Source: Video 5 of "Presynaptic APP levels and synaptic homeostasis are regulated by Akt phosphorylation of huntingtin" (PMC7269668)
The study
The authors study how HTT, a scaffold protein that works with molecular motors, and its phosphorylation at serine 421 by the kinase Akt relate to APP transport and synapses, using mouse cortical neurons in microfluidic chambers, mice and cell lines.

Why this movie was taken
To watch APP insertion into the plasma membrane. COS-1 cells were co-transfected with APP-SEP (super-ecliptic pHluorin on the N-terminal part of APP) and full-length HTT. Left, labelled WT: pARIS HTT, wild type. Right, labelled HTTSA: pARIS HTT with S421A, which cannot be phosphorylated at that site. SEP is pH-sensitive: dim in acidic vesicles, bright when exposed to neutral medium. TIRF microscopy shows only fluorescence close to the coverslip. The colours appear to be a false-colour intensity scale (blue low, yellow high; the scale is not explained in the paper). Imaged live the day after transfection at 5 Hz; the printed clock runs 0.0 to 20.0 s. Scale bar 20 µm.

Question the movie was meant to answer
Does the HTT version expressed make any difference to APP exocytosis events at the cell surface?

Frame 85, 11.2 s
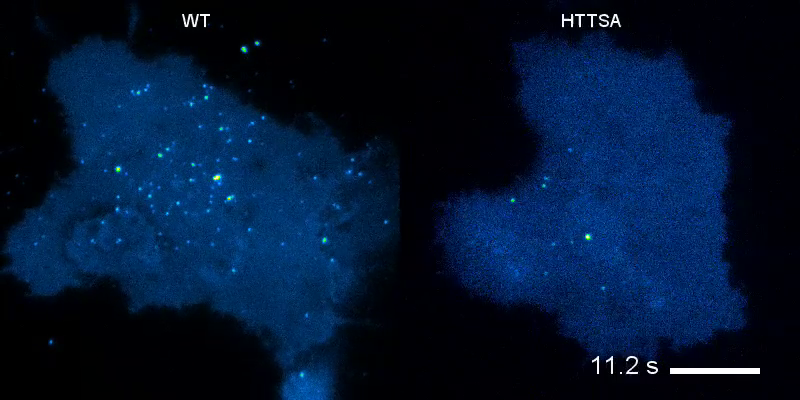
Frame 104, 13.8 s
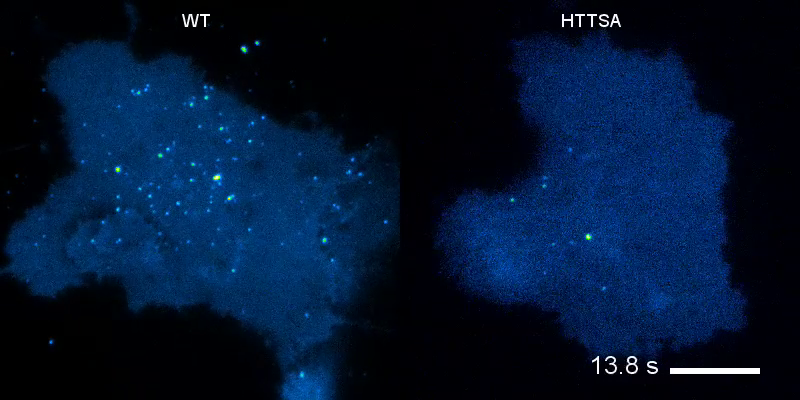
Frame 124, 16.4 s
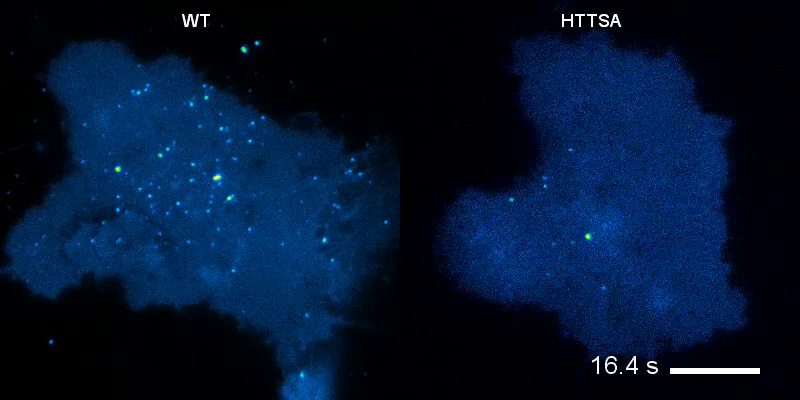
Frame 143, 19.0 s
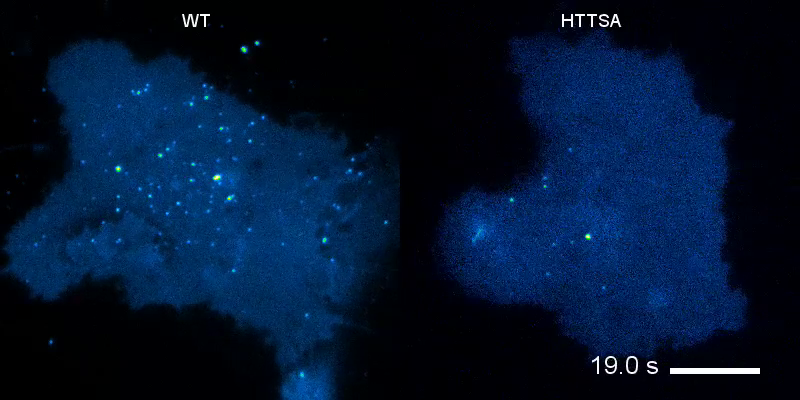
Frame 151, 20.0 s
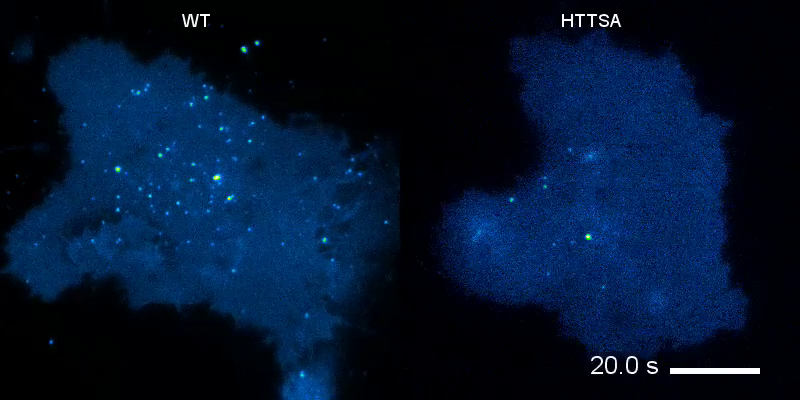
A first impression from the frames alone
A curved tubule 3-4 µm long lights up along its whole length, then drains for about two seconds. Frames: no structure at 17.8 s. At 18.0 s a curved streak is lit end to end, a halo then grows most strongly at its inner end, and the streak is still visible at 20.0 s. Established: protons can pass a fusion pore much faster than a membrane protein diffuses through it. Inference: a tubular carrier keeps its shape after fusing at one point, so APP drains through a narrow neck. The 12.6 s event in the same lobe also began lopsided with a streak. A post-Golgi or recycling tubule are both possible.

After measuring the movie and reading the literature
Tube-shaped carriers empty APP through one end
In one cell, a tube about 3.5 micrometres long carrying the Alzheimer's protein APP lit up along its whole length within a fifth of a second, then passed its protein into the cell surface from one end over about two seconds, its far end fading first.

What cannot be tested comes first: there is one cell per condition, five images per second, and no tubule, Rab or depth marker. Fusion at one point and the carrier's origin are inferred.

Cells deliver membrane proteins such as APP by fusing carriers with the plasma membrane. The probe is dim inside acidic carriers and bright once the inside meets the medium. Most fusions here look like dots that bloom into halos. Is one of them, late in the HTTSA cell, a tube?

It is. With duplicate file frames removed, nothing is detectable at 17.8 s; at 18.0 s a streak is lit end to end at about 18 times the noise. It is 3.3-3.8 um long, as narrow as static dots, and stays in place for 11 images, excluding a smeared moving vesicle. A halo follows 0.2-0.6 s later, centred on the inner tip. As it grows, the streak loses about 84% of its excess light. The simplest account is fast neutralisation, then slower escape of APP at one end. A nearly neutral tube arriving just before fusing is not excluded. Total light also rises 2.4-fold, which pure draining would not give; cargo moving closer to the glass would.

The proposed narrow neck is not supported. The halo spreads at about 1.2 um2/s, so diffusion along a closed tube is already slow. In nine simulated fixed tubes the exit end ends up dimmer than the far end after halo subtraction. The movie shows the reverse: far third 44 to 13 by 19.0 s, exit third 33 to 24. The raw exit-minus-far difference moves from -11 to +25, against noise of 3. The tube may be absorbed toward its exit, or its far end may tilt away from the glass. Its length did not clearly shrink, which weakens simple retraction.

A 2 um tubule at 9.6 s in the same lobe repeats both features, though there only raw values were measured. So the pattern holds in two of two clear tubules, among 17 onsets. Three other elongated onsets, two of them in the WT cell, do not show it clearly. Nothing here links tubules to the HTT mutation, and the other movies use a different probe.

The paper reports only counts of 'dots' per minute; Figure 5A seems to show this lobe with two round events. The nearest paper I opened models delayed release from point-like carriers. I recall early reports of tubular carrier fusion but could not open them. I therefore call it a new case of a known kind.

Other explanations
1. Near-neutral tubule enters the TIRF field, then fuses 0.2-0.4 s later. For: halo lags the streak; total light rises. Against: full length appears in one image, no tip entering first, no later displacement. Not excluded at 5 Hz; 0.12.
2. Several point fusions in a row. For: unresolved width, slight beading. Against: one halo at one tip, whole length lit in the same frame; 0.03.
3. Motion blur of a vesicle. Against: same place and axis for 11 images; <0.01.
4. Codec, duplicate, focus or splice artefact. Against: duplicates removed, peak about 18 sd, no step or shift, static dots unchanged; <0.01.
5. Far-end-first fading is halo light lying under the exit end. For: raw thirds, the only ones measured for the 9.6 s tubule, include halo, and the Gaussian halo is approximate. Against: in the 18.0 s event it survives subtraction, and the same raw measure in all 9 fixed-tube simulations gives at most 5 units of exit excess at 1.0 s, against 25 observed. 0.2.
6. HTT-S421A makes carriers tubular. For: both clear tubules are in the HTTSA cell. Against: one cell each, a WT background that is brighter and hides dim streaks, and elongated starts in WT at 0.4-0.6 and 16.0 s. Untested.

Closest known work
Nearest opened: PMC5525284, TIRF of TfR-pHluorin and Langerin fusion with delayed release from the carrier, then membrane diffusion. Same: pH jump, slow release, halo. Differs: carrier assumed smaller than the point-spread function. Left as new: a resolved tubule, APP as cargo, exit at one tip, far end fading first.
PMC6605799 (opened): RAB6 post-Golgi carriers and exocytosis hotspots. Passages read do not show a tubule lit and emptied.
PMC7199855 (opened): Rab8/10/11 tubules needed for export. Tubule fusion not shown in passages read.
PMC4571095 (opened): TfR recycling-vesicle fusion rates by TIRF; no tubule fusion in passages read.
PMC11406995 (opened): pHluorin virus-particle exocytosis with Rab6; particles.
PMC4452347 (not opened, abstract): GLUT4-vesicle VAMP2-pHluorin spots.
Recalled, not tested: evanescent-wave studies around 2000-2003 (Toomre; Schmoranzer and Simon) of tubular VSVG-GFP carriers fusing, some partially. The three ids tried were not in the open collection. If recalled correctly, they are the true nearest precedent.

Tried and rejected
Motion blur, duplicates or splices, drift and bleaching as causes. A first detector gave 264 noise-dominated hits in the HTTSA panel and was dropped; a stricter one gave 17 onsets and recovers the obvious round events at 2.8, 3.6 and 18.2 s. The coordinates for a supposed 14.x s control in a check held no event and are not used. Halo fits at 18.0-18.2 s are too weak to use. The 2.8 and 3.6 s totals overlap each other's discs after 3.6 s, so their later rise is not used. Fixed-tube simulations did not reproduce the order; retraction overshot it. Simulation parameters were chosen, not fitted. In a check the 12.6 s event and both WT events gave no consistent tip or order: the 12.6 s halo wanders, the WT 0.4-0.6 s halo lies inside a diffuse body, and the WT 16.0 s event is gone in about 0.6 s. WT 15.0 s is dim and merges with its neighbour.

